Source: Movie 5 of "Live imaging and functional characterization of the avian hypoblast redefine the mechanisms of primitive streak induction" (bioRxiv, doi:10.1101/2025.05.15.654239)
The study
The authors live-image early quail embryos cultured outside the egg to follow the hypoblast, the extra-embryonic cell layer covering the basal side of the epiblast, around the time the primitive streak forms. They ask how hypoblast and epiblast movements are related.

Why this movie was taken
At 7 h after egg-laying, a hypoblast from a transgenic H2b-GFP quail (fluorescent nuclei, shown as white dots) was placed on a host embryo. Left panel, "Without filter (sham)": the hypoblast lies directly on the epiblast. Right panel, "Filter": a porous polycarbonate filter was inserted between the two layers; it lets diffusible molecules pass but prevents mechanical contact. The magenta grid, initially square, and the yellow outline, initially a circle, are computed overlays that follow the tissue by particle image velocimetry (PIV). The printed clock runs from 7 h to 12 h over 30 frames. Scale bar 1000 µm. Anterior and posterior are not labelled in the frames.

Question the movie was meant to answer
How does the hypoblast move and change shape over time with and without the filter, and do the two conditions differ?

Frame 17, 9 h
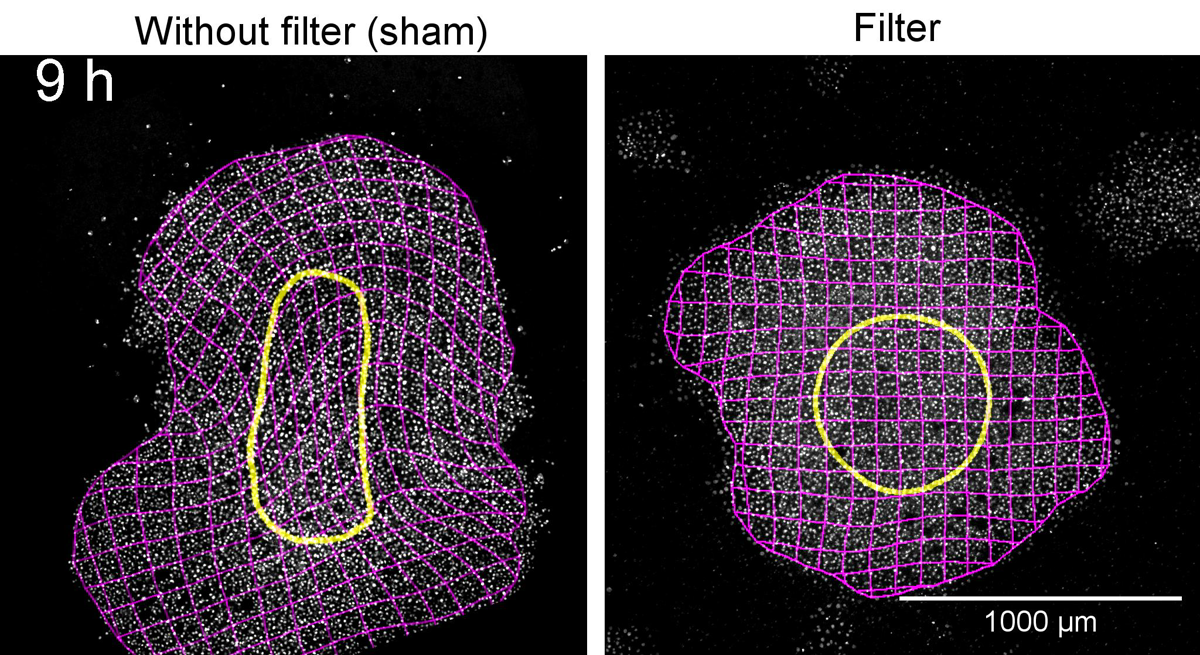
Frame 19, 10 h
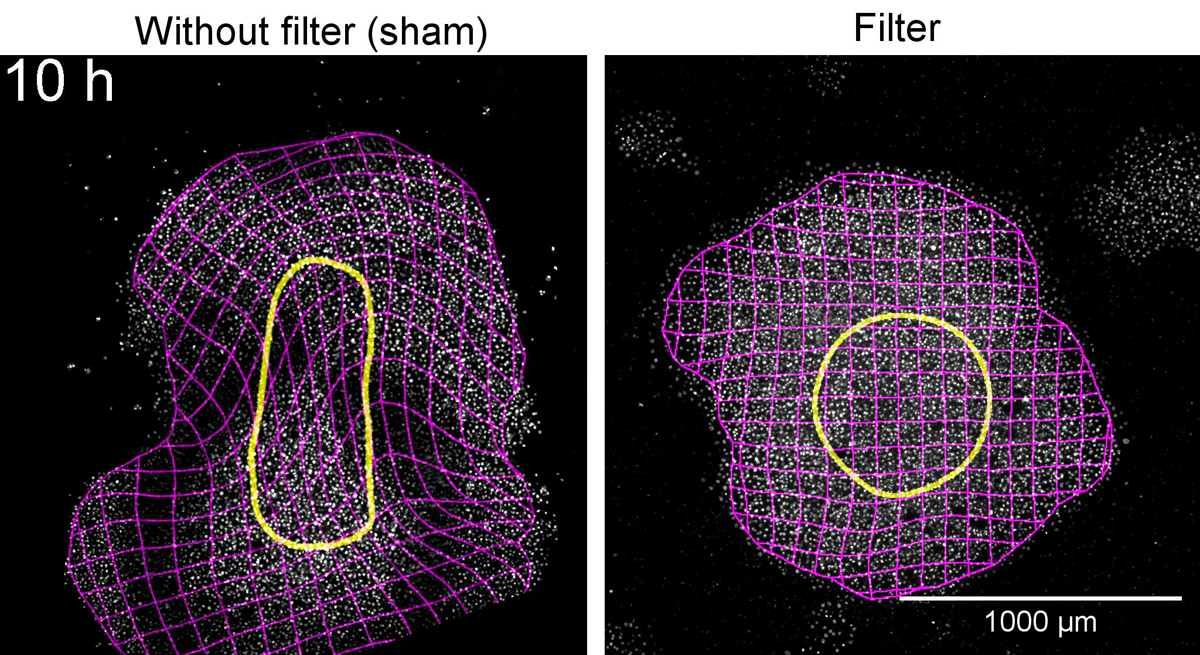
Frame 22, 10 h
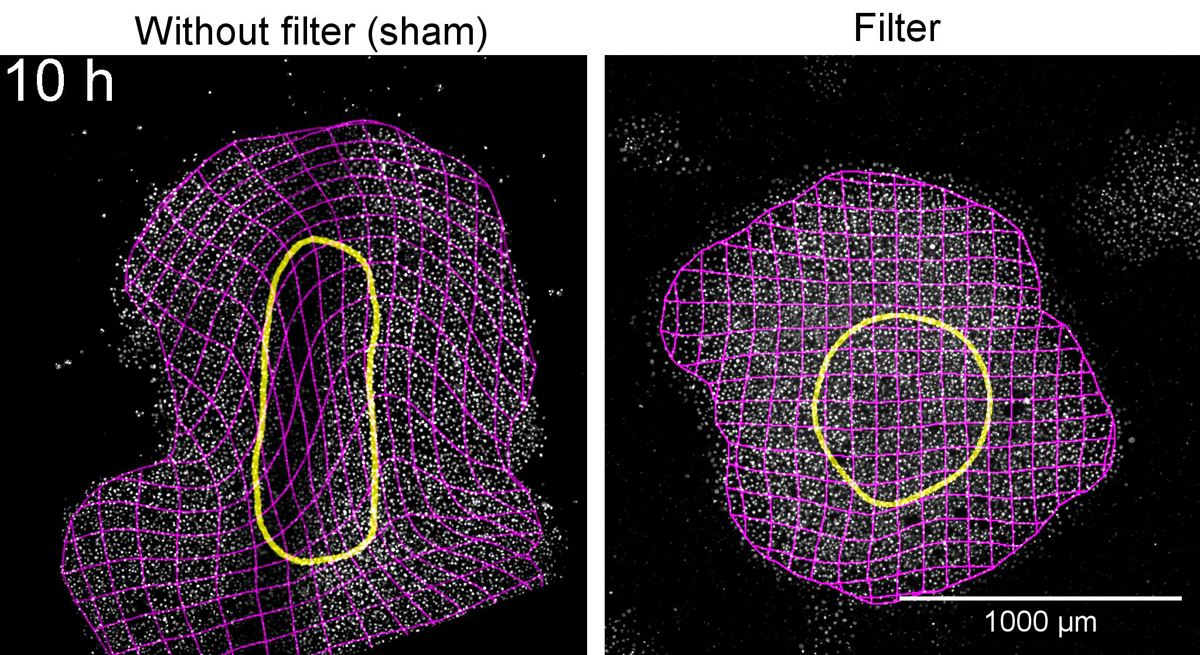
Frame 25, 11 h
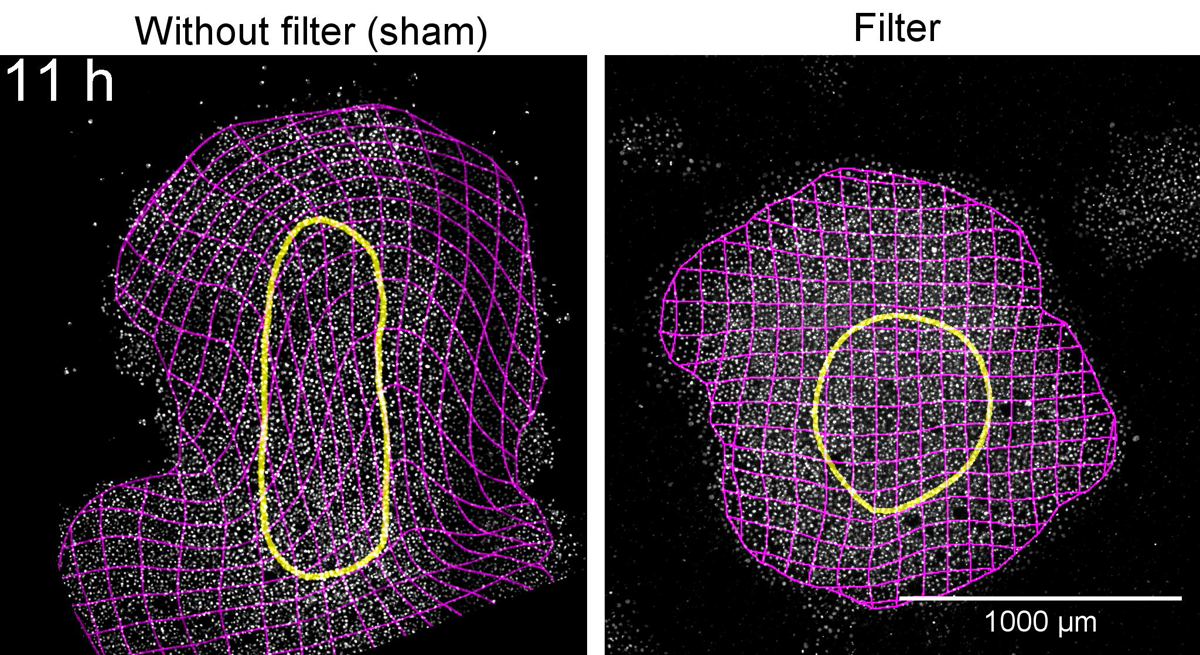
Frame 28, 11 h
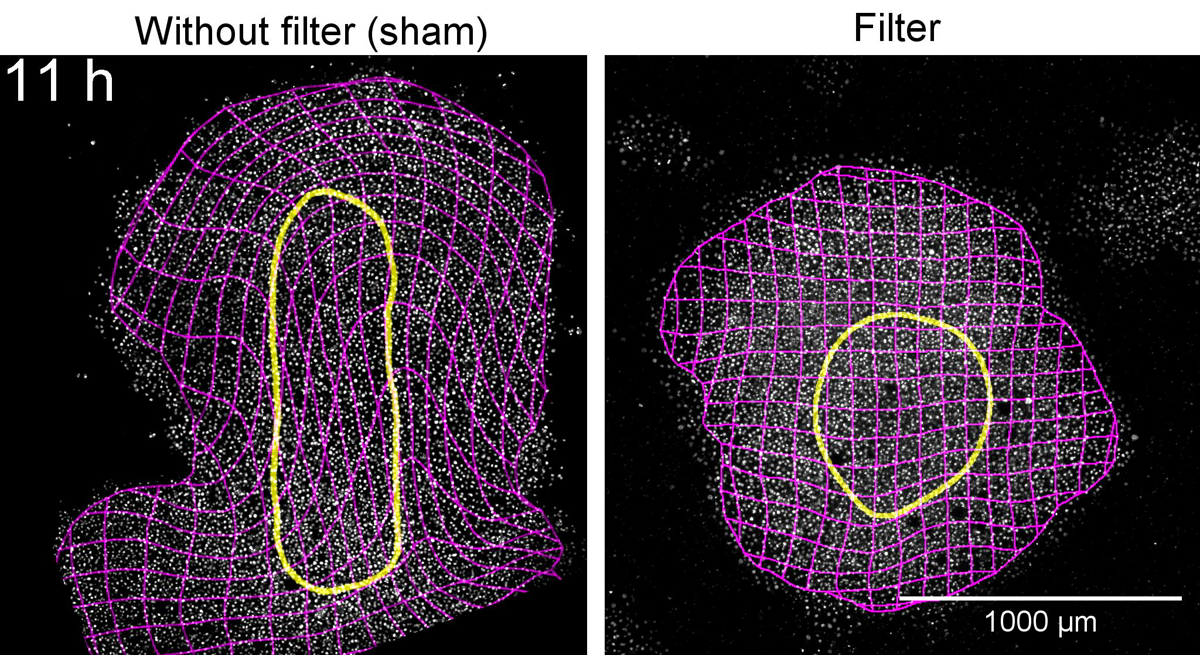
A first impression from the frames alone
Extension continues after convergence stalls: shear gives way to one-axis dilation. Frames show the disc lengthening and narrowing together until just before 10 h. After that it lengthens at a similar or higher pace with almost constant width. A sheet passively copying an area-conserving convergent extension should keep narrowing. Inference: the hypoblast may couple differently along and across the axis. It could be carried lengthwise but slip or resist crowding across the midline, for example once the epiblast below begins to lose cells by ingression at the streak. Alternatively, the epiblast strain itself changes mode at this time. Early avian streak formation is known to involve midline convergence and ingression, but the epiblast is not visible here. Focus changes between frames 18 and 26 weaken the width measurement, although the width also stays flat in the sharp frames 26 to 30.

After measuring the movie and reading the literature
Quail hypoblast keeps lengthening after narrowing stalls
In three quail embryos the hypoblast under the forming streak kept lengthening after its narrowing slowed, stopped or reversed at about 8.5 to 10 hours; in the one embryo where both layers could be compared, the epiblast at the streak went on narrowing.

Tests this claim needs and lacks come first. The epiblast under this sham graft is not visible, only one two-layer embryo was measurable, and nothing here blocks ingression. Cause is therefore untested, and no calls remained for further work.

As the primitive streak forms, the hypoblast beneath it is drawn into a long narrow shape. In the sham graft the tracked disc narrowed from 152 to 103 px by frame 17, then stood at 117 px at frame 30, while its length rose from 270 to 423 px and its area grew 1.76-fold. Independent tracking with the drawn lines masked gave the same plateau. It is not perfectly flat: some re-widening falls in dark frames, and slow narrowing returns in frames 26-30. Shear halves but continues; area growth rises.

The stall recurs in one embryo each of two other movies. In a second chimera all five overlapping discs reach a width minimum at 8.4-9.7 h, though one had hardly narrowed and most then widen. In an unmanipulated hypoblast the tracked posterior region stalls near 9-9.5 h, with slight further narrowing.

In the single two-layer embryo, the epiblast at the streak keeps converging at 0.13-0.19 per hour to 12 h. The hypoblast follows it until 9 h (relative transverse strain 0.00 per hour) and then departs (+0.11, interval 0.08-0.13, 21 tracks). This favours expansion of the hypoblast offsetting convergence. Three results limit it. Further forward on the midline, the epiblast itself widens, so the sham disc could partly be copying that. An axial offset is present throughout, so 'coupled lengthwise, slipping sideways' is not shown. The late difference between axes excludes zero in one of three linking settings.

The filter disc also matters. Without contact it does not converge, yet after frame 17 it grows mostly along one axis, at 0.06 per hour in area against 0.25 in the sham. Part of the late phase may thus be intrinsic. Whether contact adds expansion or the filter restrains it cannot be told from one disc each.

The source paper already contains the core: persistent rotation plus expansion peaking at 10-12 h, with a hypoblast that gains area over a streak where the epiblast loses it. Left as new are the timing of the stall in three embryos and, in one embryo, the late onset of the transverse difference between layers. Imaging both layers in several sham embryos would settle it.

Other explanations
1. Epiblast changes strain mode and the hypoblast copies it (about 17%). For: the anterior midline epiblast in Movie 4 widens after 9 h; the sham's epiblast is not visible. Against: at the streak the Movie 4 epiblast keeps converging, and the paper's sham epiblast map loses area at the streak over 7-12 h.
2. Graft or free-edge spreading (about 10%). For: Movie 2 graft area rates are high, 0.2-0.4/h. Against: the unmanipulated Movie 1 region also stalls.
3. Focus or tracking artefact (about 8%). For: dark frames 18-25, poor matching at step 25, slow narrowing after frame 26. Against: independent tracking and Movies 1 and 2.
4. Other, including material entering beneath the streak by ingression or endoblast (about 5%); not tested.
Within the best explanation, intrinsic versus contact-dependent expansion is unresolved. For intrinsic: the filter disc also speeds up and grows along one axis after frame 17, and Figure 1E' shows expansion peaking at 10-12 h. Against: filter rate is a quarter of the sham's, one disc each, and the filter may itself restrain spreading.

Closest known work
Nearest: the source preprint 10.1101/2025.05.15.654239, opened in passages. Same: late hypoblast expansion on top of persistent shear, and hypoblast-epiblast difference being expansion. Different: layer difference averaged over 4-12 h, axes not followed in time. Left as new: the timed convergence stall in three embryos and, in one embryo, the onset of a transverse layer difference after 9 h.
PMC12137940, opened in passages: chick epiblast flow model and data, negative divergence in the streak; no hypoblast comparison in the passages seen.
PMC7511600, opened in passages: review of isotropic and anisotropic epiblast strain; no hypoblast strain in the passages seen.
PMC4029171 and PMC7033729: seen in search only, not opened. Zamir et al. 2008 on matrix motion: cited by the preprint, not found by search, not read.

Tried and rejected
Nuclear counting as a check on area growth: detector saturates at these densities. First tracking script crashed and was rewritten. 'Carried lengthwise, slips sideways' as a rule: not accepted, axial offset persists and the axis difference excludes zero in 1 of 3 settings. 'Shear ends': not accepted, it falls to 0.07/h. 'Filter shows no late one-axis growth': withdrawn, it does so weakly. Removing marked cells ending in the streak clump in Movie 4 left the result unchanged but removed only one track.

